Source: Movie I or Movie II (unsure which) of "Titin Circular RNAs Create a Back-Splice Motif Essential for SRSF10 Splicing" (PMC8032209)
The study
The authors study circular RNAs made from the human titin (TTN) transcript. They use lentiviral shRNAs against the back-splice junction of one of them, cTTN1, to deplete it in cardiomyocytes derived from human induced pluripotent stem cells of a healthy man, and test what it does in these cells.

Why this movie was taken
It belongs to the contraction analysis of engineered heart tissues made from these cardiomyocytes. Tissues given the cTTN1 shRNA or a negative control shRNA (shSCR) were analysed 7 and 14 days after they were generated, with the MUSCLEMOTION algorithm. The file has no label or caption, so the treatment and day of this tissue are unknown. A single view shows one tissue; the frames appear to be ordinary light images, with no fluorescent marker described for this assay. Frame interval and scale are not given; there is no clock or scale bar.

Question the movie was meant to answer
Does the engineered heart tissue contract, and if so, how large and how regular is the movement?

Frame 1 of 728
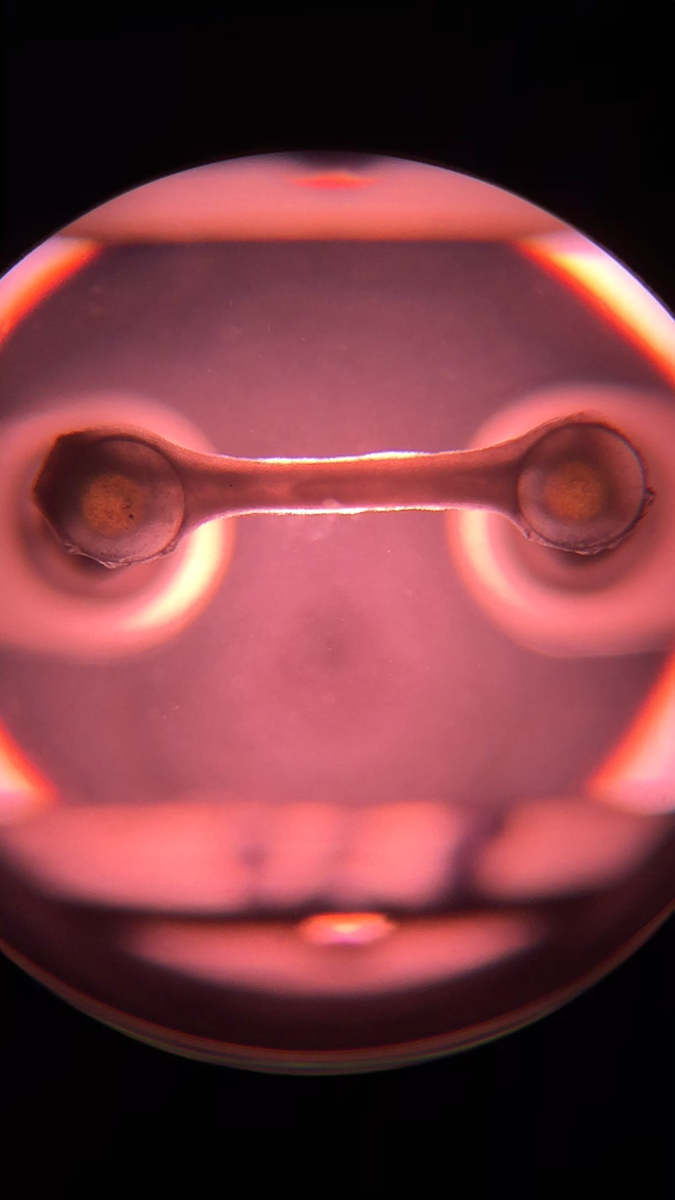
The cardiomyocytes here have been built into a strip of engineered heart muscle, held between two posts that the tissue wraps around at each end. In such tissues, the cells typically sit in a hydrogel that they and any stromal cells pull together over days. The posts, probably flexible silicone, resist that pull, so tension runs lengthwise and encourages myofibrils to align with it. This strip has clearly compacted: its middle is narrow and continuous, with smooth, inward-curving edges that flare into a cuff around each post, the shape expected of a tissue under sustained tension.

iPSC-derived cardiomyocytes usually beat spontaneously. An action potential spreads through gap junctions, calcium rises, and sarcomeres shorten together; relaxation follows as calcium is cleared, with titin's elasticity helping to restore length. If the posts bend, each beat should draw them together. The experiment asks whether losing cTTN1, a circular RNA from the titin transcript, changes the size or regularity of that movement; this tissue could be depleted or control.

For now the tissue looks intact and attached at both ends. One frame cannot show whether it is relaxed, contracting or not beating, and individual cells and sarcomeres are not resolved.

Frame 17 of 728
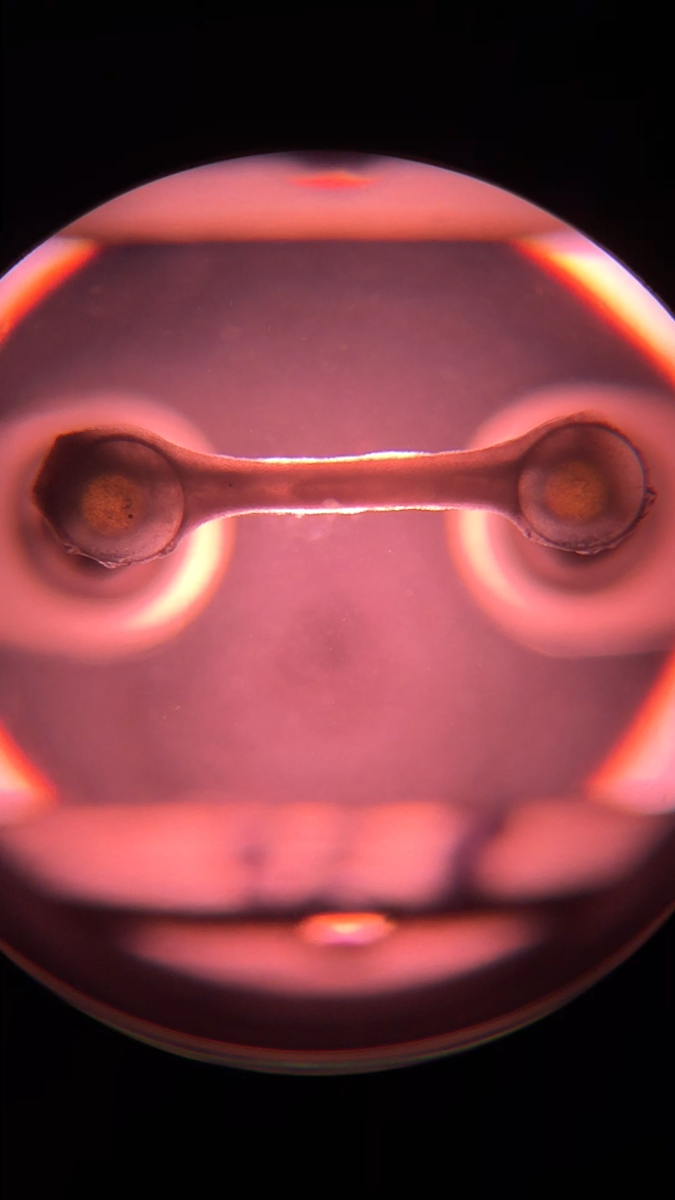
The tissue holds a steady length through this short interval, with no clear contraction. The two posts keep their spacing and the strip keeps its width, so the cardiomyocytes show no coordinated shortening large enough to draw the ends together. The simplest reading is that the muscle is between beats: with calcium low, few cross-bridges would be cycling, and what tension remains would be passive, carried by matrix, stromal cells and titin. That is an inference, since neither calcium nor force is measured here.

A twitch too small to resolve, or one falling between the sampled moments, is also possible. The frame interval is unknown, but at ordinary video rates these 16 steps would last about half a second, shorter than the pause between beats in many spontaneously beating tissues. So the stillness does not yet mean that the tissue is silent, and says nothing about which shRNA it received.

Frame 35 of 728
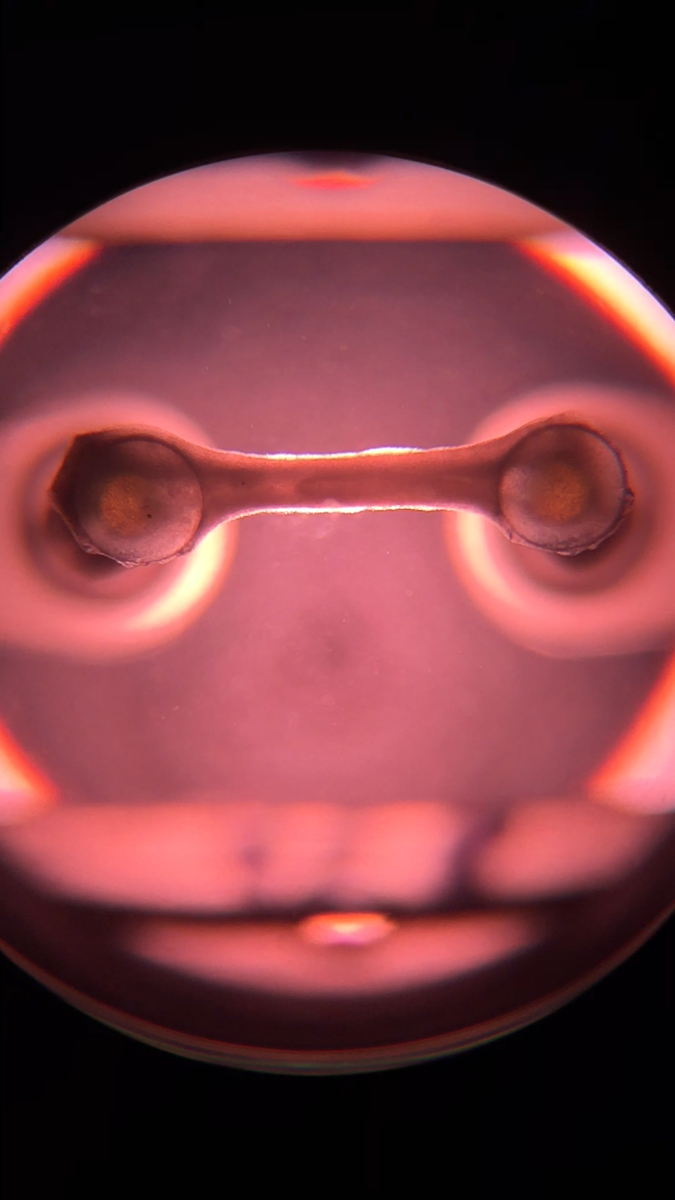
The muscle now contracts as a unit: both ends are drawn inward by similar amounts, and the strip between the posts shortens by roughly a tenth. Movement starts early in the interval, proceeds fairly steadily, then slows near the end, so the tissue is close to peak shortening. It has not begun to relax. The blurred surroundings of the posts stay still while the tissue-covered ends move, so the posts are bending and the cells shorten against an elastic load.

This supports the earlier reading of a pause between beats. Probably an action potential spread through the strip and raised calcium in most cardiomyocytes, letting cross-bridges cycle in aligned sarcomeres. Slowing would follow as the bent posts push back and calcium falls. The smooth pull at both ends argues for well-coupled cells, although local delays cannot be resolved. One contraction shows neither regularity nor treatment, and what triggered it, spontaneous or paced, is unknown.

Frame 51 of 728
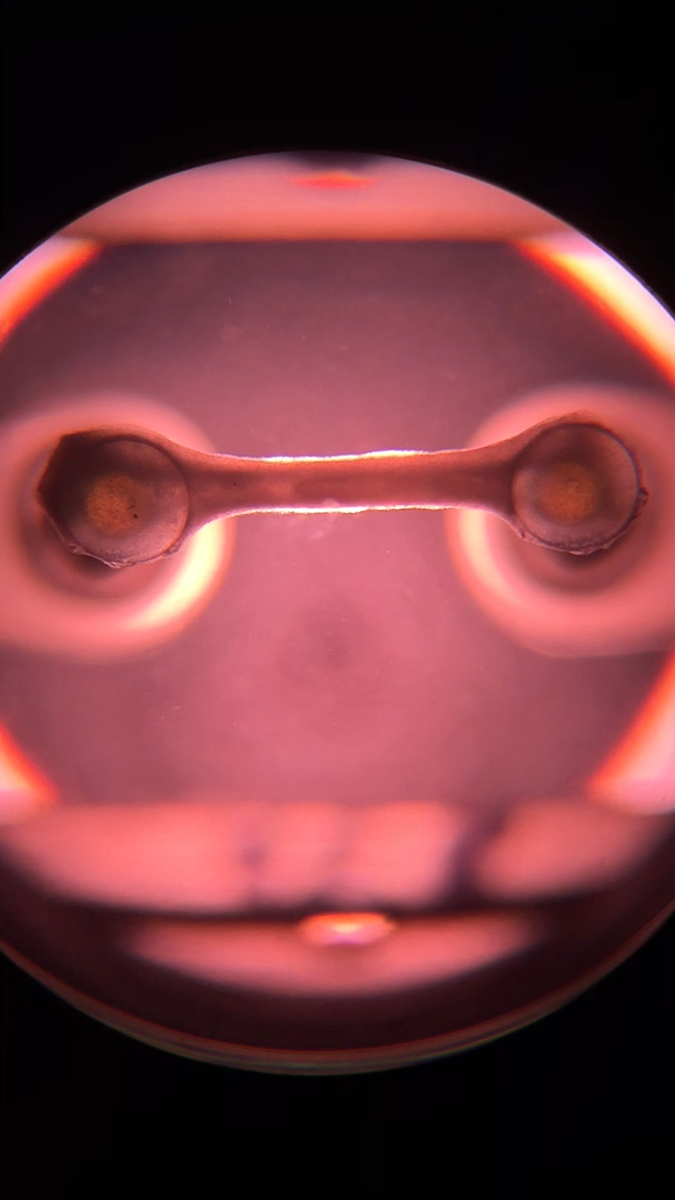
The muscle relaxes, and the bent posts spring back and stretch it out again. It stays near peak shortening for the first few frames, then lengthens fairly steadily. Both ends move outward by similar amounts, and the strip between the posts regains most of the roughly one tenth it had lost. This confirms that the previous frame was close to the peak.

Underneath, cardiomyocytes are probably pumping calcium back into the sarcoplasmic reticulum through SERCA and out through the sodium-calcium exchanger, so cross-bridges detach and fewer resist the load. Recoil of the posts is likely the main force restoring length; titin's contribution cannot be separated here. The gradual return suggests that falling active tension sets the pace, since unloaded posts would probably snap back faster.

The matching recovery at both ends fits well-coordinated relaxation. Whether lengthening is complete, and whether the next beat repeats this size and timing, is not yet shown.

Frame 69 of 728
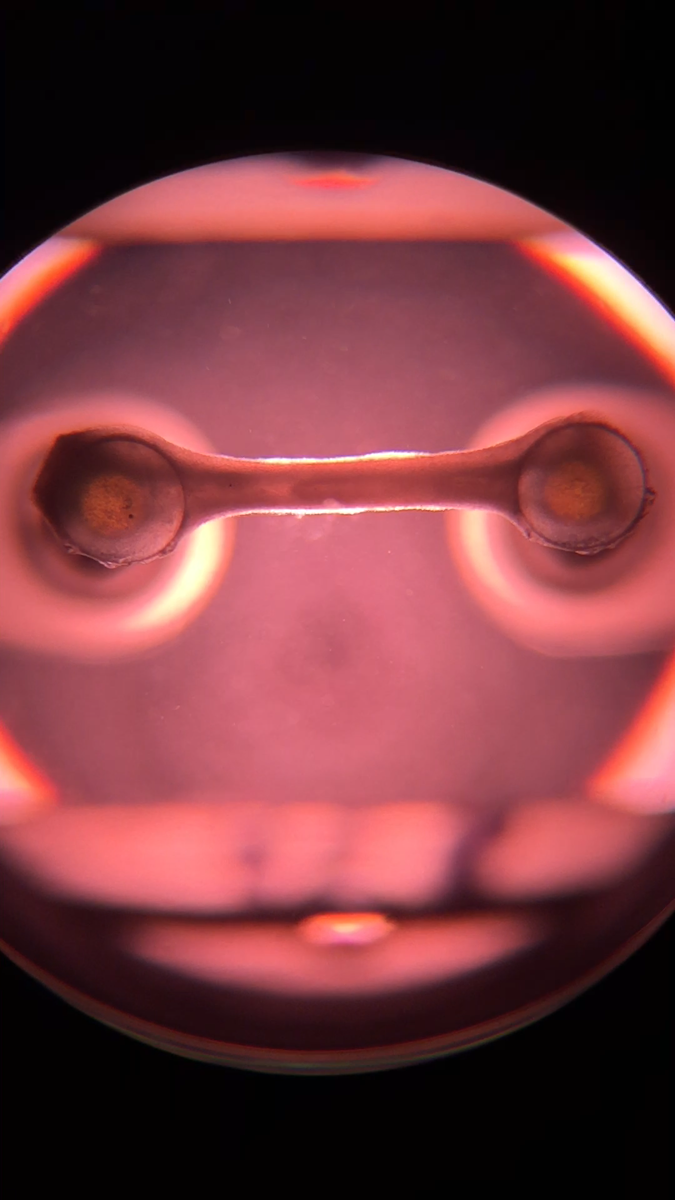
The muscle finishes relaxing and enters a rest phase. The posts spread a little further, lengthening the strip by about another 3%. Most of this comes in the first half of the interval; the movement then slows and both ends hold nearly still, with no new contraction or visible aftercontraction.

The tapering end is what is expected as the last force-bearing cross-bridges detach and the posts, now less bent, recoil more weakly. Slow calcium removal or viscous drag in the matrix could also produce this tail, and movement alone cannot separate them. At rest, the posts are probably balanced by the passive tension of matrix, stromal cells and titin.

One whole twitch has now been seen, taking roughly 40 frames, with relaxation apparently somewhat longer than shortening. Prolonged relaxation can mark a diseased muscle, but without a frame rate or a matched control this says nothing about cTTN1. Regularity still awaits the next beat.

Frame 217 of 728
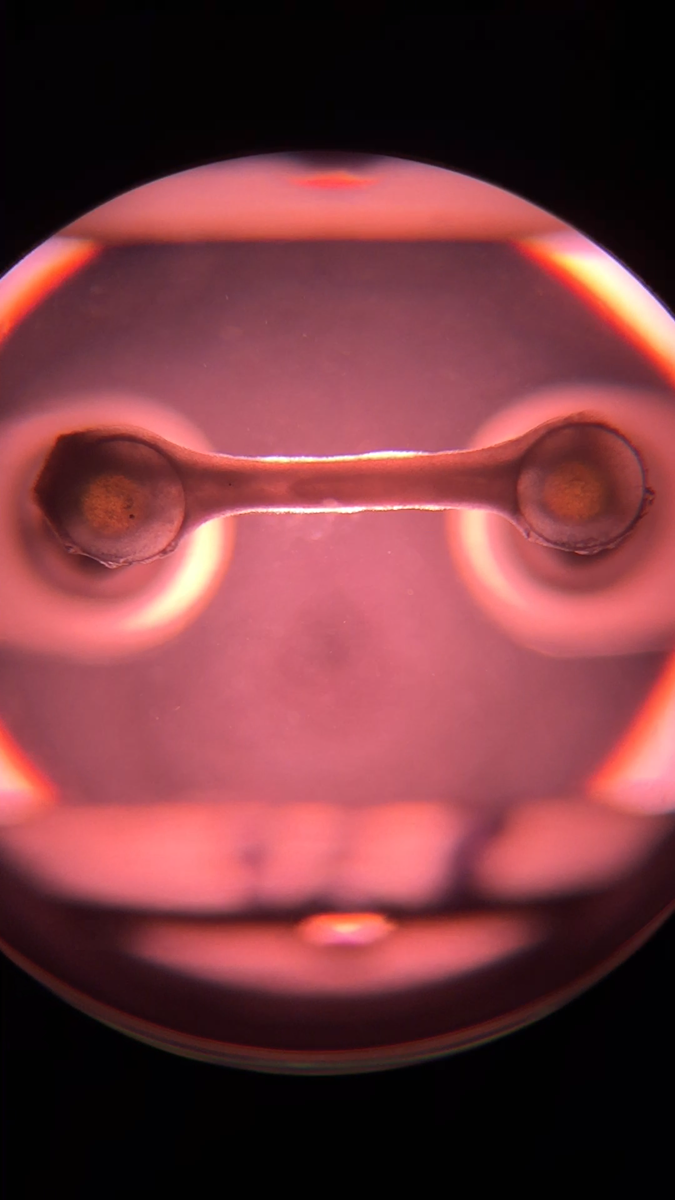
The muscle has beaten twice more and is now just starting its next contraction. The two twitches peak near frames 105 and 166. In each, both ends are drawn inward together and the strip loses about 11% of its length, within 4% of the first twitch. Shortening takes about 15 frames and relaxation about 25, quick at first and then with a slow tail. Probably a similar share of the cardiomyocytes was recruited each time by a similar calcium signal, though neither is measured.

Between beats the tissue returns to the same resting length to within about 0.2%. Active tension is therefore not visibly accumulating, as incomplete calcium removal might cause, and the cuffs have not slipped on their posts. At frame 217 itself, both ends have just begun to move inward, by about half a percent of strip length.

The beats are not evenly spaced: the first two peak-to-peak intervals are about 70 and 61 frames. The shortening and relaxation times hardly differ, so most of the difference lies in the rest before the beat. That fits a spontaneous pacemaker whose slow depolarisation varies better than pacing at a fixed rate. It does not identify the shRNA.

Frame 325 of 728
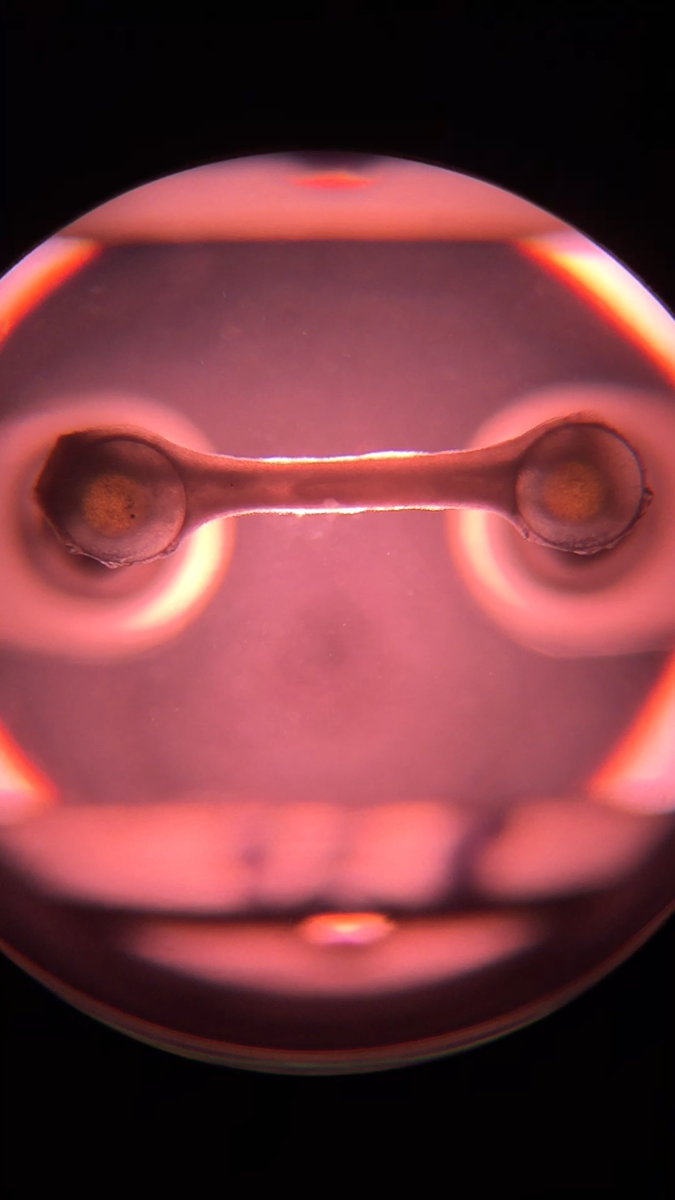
The muscle completes two more whole-tissue twitches. The contraction that was just starting at frame 217 peaks near frame 231, and the next peaks near frame 306 and is almost over now, with only about 1% of shortening left. Each time both ends move inward together and the strip loses about 11% of its length, so myofilament activation and release remain repeatable, with no visible fatigue, loss of recruitment or rise in resting tension.

The intervals before these beats are about 65 and 75 frames, which widens the spread seen so far. The second twitch follows the longest rest up to this point, about 37 frames, and it is also the largest and fastest to shorten, though only by a few percent in size. A longer rest may let the cardiomyocytes reload their calcium stores and let calcium channels recover, so that more calcium is released at the next beat; this is a guess, since calcium is not measured.

The rests before both twitches show no small extra contraction, which gives no sign of spontaneous calcium release large enough to move the tissue; smaller or local events would be missed. The uneven intervals argue against fixed-rate pacing, and do not reveal the treatment.

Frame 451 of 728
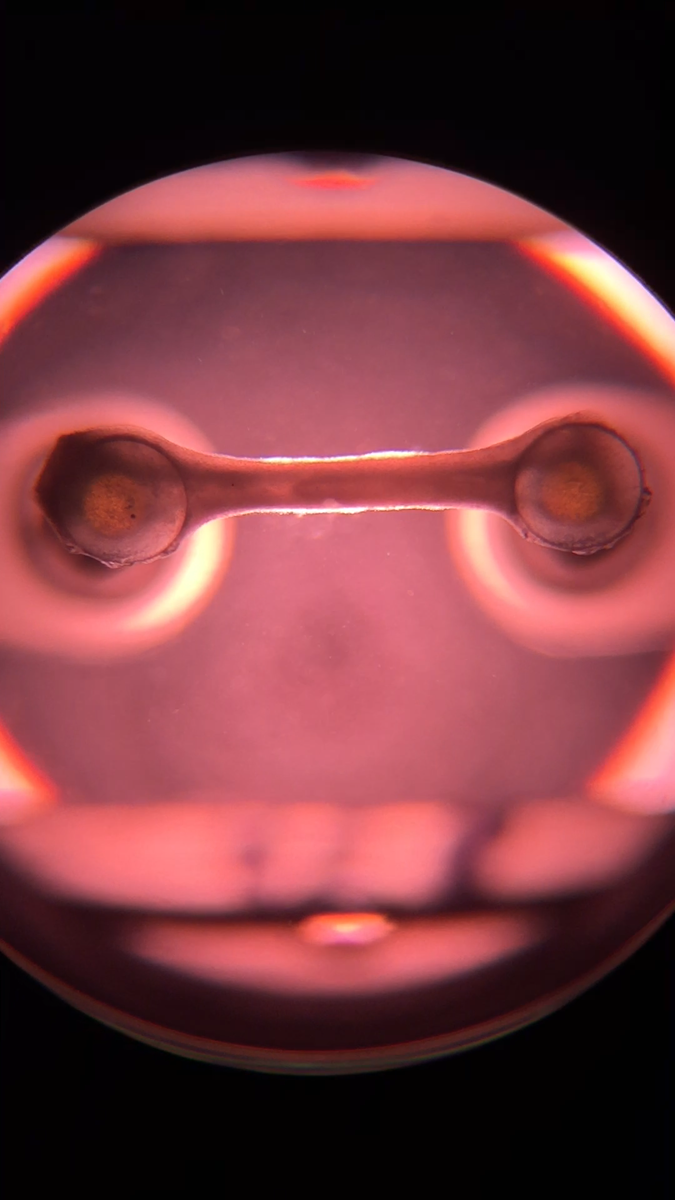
The muscle keeps cycling between rest and whole-tissue contraction, but these two twitches differ slightly from the one before. The first begins near frame 349, after a rest of only about 17 frames, and peaks near 366; it is the smallest so far, about 6% below the preceding large twitch (10.5% of strip length against 11.3%). The second begins near 416, after a rest of about 24 frames, peaks near 432 and is still recovering now, with about 1.5% of shortening left.

Both twitches rise and fall less smoothly than their predecessor: shortening slows part-way up and relaxation pauses part-way down, at both ends in step. After a short rest some cardiomyocytes may be incompletely recovered, so that they release less calcium or join late and spread the contraction in time. Other causes are possible, because neither the calcium signal nor the path of activation is visible.

The peaks follow the previous ones by about 60 and 66 frames, so the spread continues. Between them the tissue lies still and returns to its resting length to within about 0.2%, so neither residual active tension nor slow remodelling has measurably shifted the resting state. The rhythm is roughly regular but not exact, and does not reveal the shRNA.

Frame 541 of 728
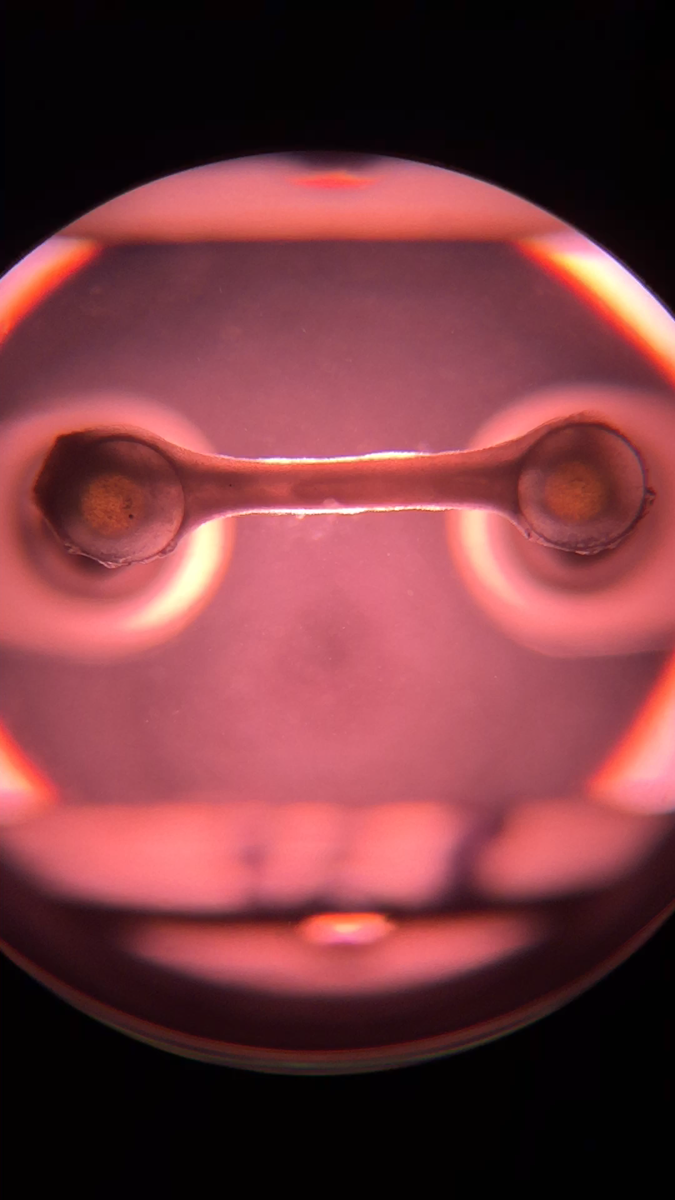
The muscle completes another whole-tissue twitch and returns to rest. First the last 1.5% or so of the preceding contraction disappears. After a still pause of about 30 frames, both ends begin moving inward near frame 488, the strip shortens by about 11%, and the peak comes near frame 503. It is half relaxed by 515 and within 1% of resting length by 524. A slow tail then carries it the rest of the way over the next 15 to 20 frames. Full recovery suggests that calcium removal keeps pace with the beat.

Shortening takes about 15 frames and relaxation about 25, the same imbalance as in the earlier beats. Falling active tension, viscous drag in the matrix or slow calcium removal could each make relaxation the slower phase.

This peak follows the last by about 71 frames, after a longer rest than the two preceding beats had. The twitch is again smooth and about 3% larger than the last one. The smaller, uneven twitches were therefore not the start of a decline, and the size seems to follow the rest before the beat.

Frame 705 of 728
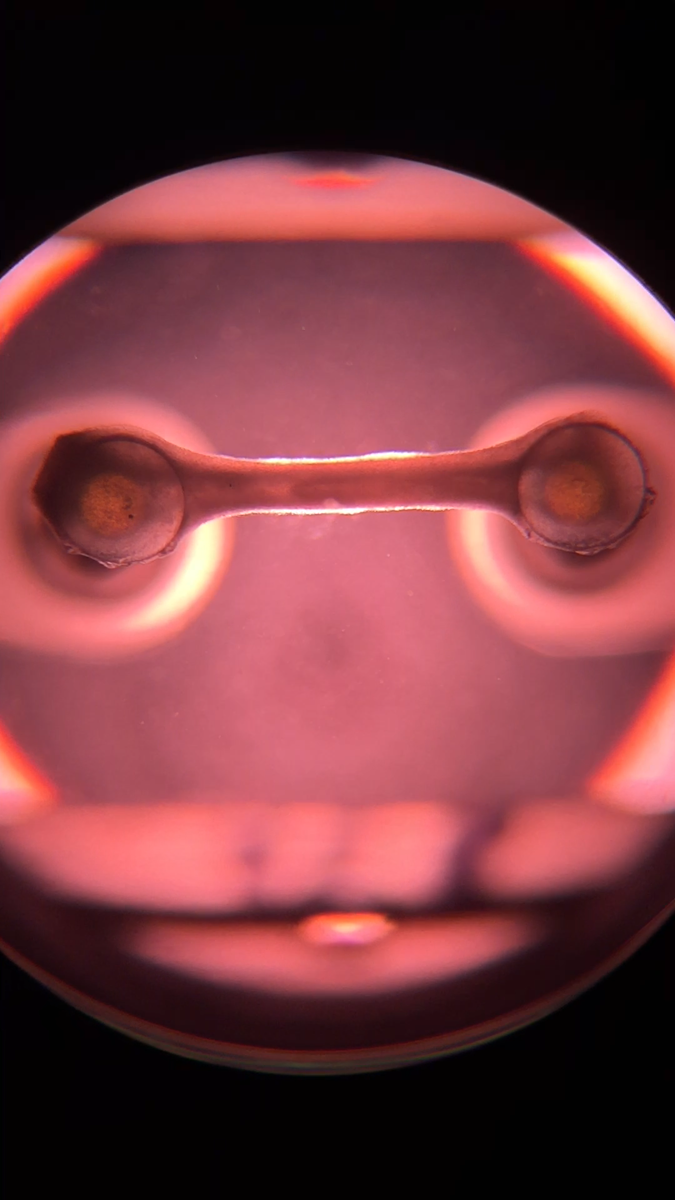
The muscle contracts twice more and is at rest again. The twitches peak near frames 585 and 656. In both, the ends move inward together, the strip loses about 11% of its length, and the movement is smooth. Relaxation from the second is half complete by frame 668 and within 1% by 679, followed by the usual slow tail. The resting length matches that at frame 541. Calcium release, cardiomyocyte recruitment and cross-bridge detachment therefore probably remain stable, with no visible fatigue or aftercontraction and no regular alternation of strong and weak beats.

The two peaks follow their predecessors by about 82 and 71 frames. The first is the longest interval so far, but the second is back near the usual value, so this is one long pause and not a steady slowing. The twitch after the long pause, whose rest lasted about 42 frames, is also the largest of all those seen up to now, by a narrow margin.

Twitch size thus tracks the preceding rest, though the whole range is only a few percent. The changing intervals favour spontaneous pacemaker variation over fixed-rate pacing. Lost video frames would be a poor explanation, since they would not make the next twitch larger. The shRNA remains unknown.

